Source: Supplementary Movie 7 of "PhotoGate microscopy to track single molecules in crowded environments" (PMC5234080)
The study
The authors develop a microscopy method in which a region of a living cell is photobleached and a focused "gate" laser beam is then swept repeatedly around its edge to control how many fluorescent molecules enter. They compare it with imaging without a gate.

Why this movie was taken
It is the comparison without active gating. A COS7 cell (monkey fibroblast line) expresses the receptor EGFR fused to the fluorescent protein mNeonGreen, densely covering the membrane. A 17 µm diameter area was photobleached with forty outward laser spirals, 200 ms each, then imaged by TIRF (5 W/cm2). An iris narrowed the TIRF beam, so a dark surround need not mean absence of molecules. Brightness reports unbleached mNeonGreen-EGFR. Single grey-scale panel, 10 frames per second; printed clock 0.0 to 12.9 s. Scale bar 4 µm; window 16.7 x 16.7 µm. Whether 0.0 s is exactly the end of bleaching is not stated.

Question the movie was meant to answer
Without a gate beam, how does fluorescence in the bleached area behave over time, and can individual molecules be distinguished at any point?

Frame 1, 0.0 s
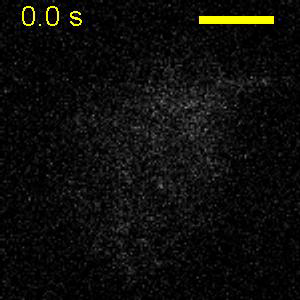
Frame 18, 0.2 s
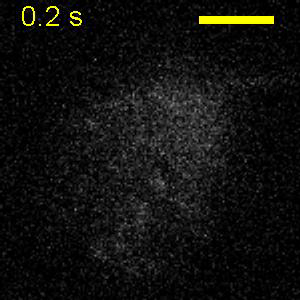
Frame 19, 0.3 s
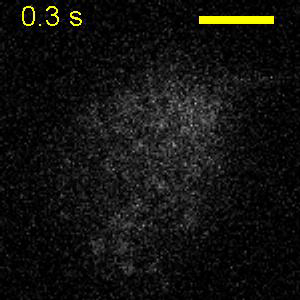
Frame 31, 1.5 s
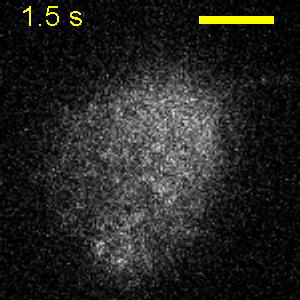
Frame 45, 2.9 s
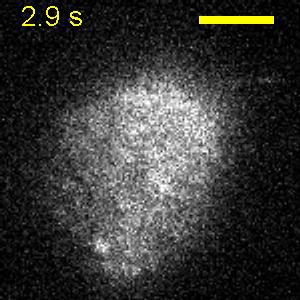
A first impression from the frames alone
MNeonGreen-EGFR signal returns in place from the first tenths of a second, then slows, unlike diffusive refilling. Frames: the haze brightens at once where it already lay, including the interior. It climbs about threefold between 0.3 and 1.5 s with no inward front. The unclipped flank slows from about 5 s. Known: EGFR diffusing at a few tenths of a µm² per second would reach the middle of a 17 µm bleached disc late and at a growing rate. Known: mNeonGreen can switch between bright and dark states under blue light. Inference: much of the bleached pool was probably only dark, so the membrane refills from within. A gate at the edge could not stop that source, and it would distort any diffusion or density estimate. EGFR vesicles rising into the evanescent field, or drifting excitation or focus, could contribute. The bleached circle may also be off-centre.

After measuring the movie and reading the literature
Bleached membrane brightens everywhere at once, not edge-inward
In one movie of one cell, a laser-bleached membrane patch regained its glow over the first 3 seconds at the same relative pace in its middle as at its lit border, which drifting receptors are too slow to do; the source, perhaps tags waking from a dark state or a fast or out-of-focus pool, was not tested.

First, what is missing: the cause was not tested. No fixed-cell control, laser log, pre-bleach frame or second ungated mNeonGreen movie is available, and my attempt to catch single molecules switching on in a gated movie failed to beat its time-reversed control (28 vs 17, then 1 vs 1).

What is seen, in one cell and one movie, is that the bleached membrane brightens in place. In unclipped blocks over the first 3 s, 5 of 5 zones from the lit border to more than 4 um inside stand at 13-15% of their 3 s signal at the start, 28-31% at 0.5 s and 60-62% at 1.5 s. Beyond 3 s the shared time course is not shown: flank fits range from 7 to 13 s, and the core saturates the display. A rising off-cell halo may flatten the profile, and the bleach edge is out of view.

Receptor diffusion does not explain this if the bleach was centred. At the paper's 0.22 um2/s the centre should hold nothing at 3 s, and 10 of 10 tested combinations of diffusion speed and wait fail. Off-centre bleaching and supply from above were not modelled. A laser ramp is disfavoured by a streak that does not brighten with the haze over most of the movie, but one end of it brightens late, so it is a weak reference.

Other movies give mixed support. Interior signal rises early in 2 of 2 gated mNeonGreen movies, and Movie 8's inner 5 um keeps about 20 spots for most of 45 s; yet Movie 2's signal later falls and Movie 8 ends at 14 spots. The eGFP movie of the same bleach size shows a dark centre and leading edge (0 of 1), with a small central gain that scatter could give.

mNeonGreen switches under blue light alone, and dark-state reversion is a known GFP FRAP artefact. I put local dark-state return at 45%, a fast or out-of-focus pool at 30%. The haze tends to be less grainy than the single-molecule movies, but the ranges touch. That 'much' of the pool was only dark is unsupported.

The paper reports quick ungated recovery and shows it in Supplementary Fig. 5c, whose 15 s panel has a brighter rim, and treats recovery as diffusion. What is left as new is the measured front-free early rise, a likely new case of a known kind.

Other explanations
(1) Fast or out-of-focus pool (cleaved cytosolic tag, secretory-membrane EGFR, upper membrane, scatter) refilled in 3D: 30%. For: smooth haze, rising halo, no front. Against: purely lateral D = 20 with a 2 s wait would stand at 0.77-0.85 of its 3 s value at t0, versus 0.15; without wait the 1.5 s centre ratio is 0.74. Exchange from above was not modelled. (2) Laser, iris or focus change: 12%. Against: a fine streak beside the patch has amplitude 16.5, 17, 10, 11, 12, 9, 7, 16, 12 while background rises 12 to 47. For: its outer segment runs 8.7, 7.9, 9.7, 6.9, 11.8, 6.8, 7.4, 10.9, then 21.5, so it is not a steady reference, and it lies at the beam margin. (3) Lateral refilling with an off-centre or incomplete bleach: 10%. For: Supplementary Fig. 5c has a brighter upper-left rim at 15 s. Against: centred-disc models fail; the lit patch is drawn inside the 17 um circle. (4) Vesicle delivery: 3%. Few fixed bright dots, otherwise even haze.

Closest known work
Nearest: PMC4169462 (opened): after a bleach, GFP-histone H2B molecules revert from a transient dark state and give a false fast FRAP component. Same: proposed mechanism and artefact. Differs: GFP, nucleus, confocal. PMC6031688 (opened): mNeonGreen switches bright/dark under 488 nm alone. Same: protein. Differs: bacteria, no FRAP, 46-763 W/cm2 versus 5. PMC10257147 (opened by keyword): TOCCSL simulation with irreversible bleaching and edge refilling; passages read include no dark-state return. PMC6650801 (EGFR-eGFP FRAP/FCS): listing only, not opened. Left as new: only the measured front-free early rise in this one ungated mNeonGreen-EGFR movie; its cause is unproven.

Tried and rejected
Abrupt-appearance test: loose detector gave roughly radius-independent births in Movie 8 (0.011-0.014 per um2 per s) but in Movie 2 few and uneven (0-0.0045); stricter version in Movie 8 28 births vs 17 time-reversed, then 1 vs 1. Not evidence for switching. First Movie 2 radial count had a wrong centre, redone. Brightness-per-molecule test to separate a ramp from rising numbers: too noisy, including negative values. Absolute photon density: rejected, gain and compression unknown. Late core slowing: clipping. Graininess as a strong argument: downgraded, ranges touch and Movie 2's first window was contaminated.

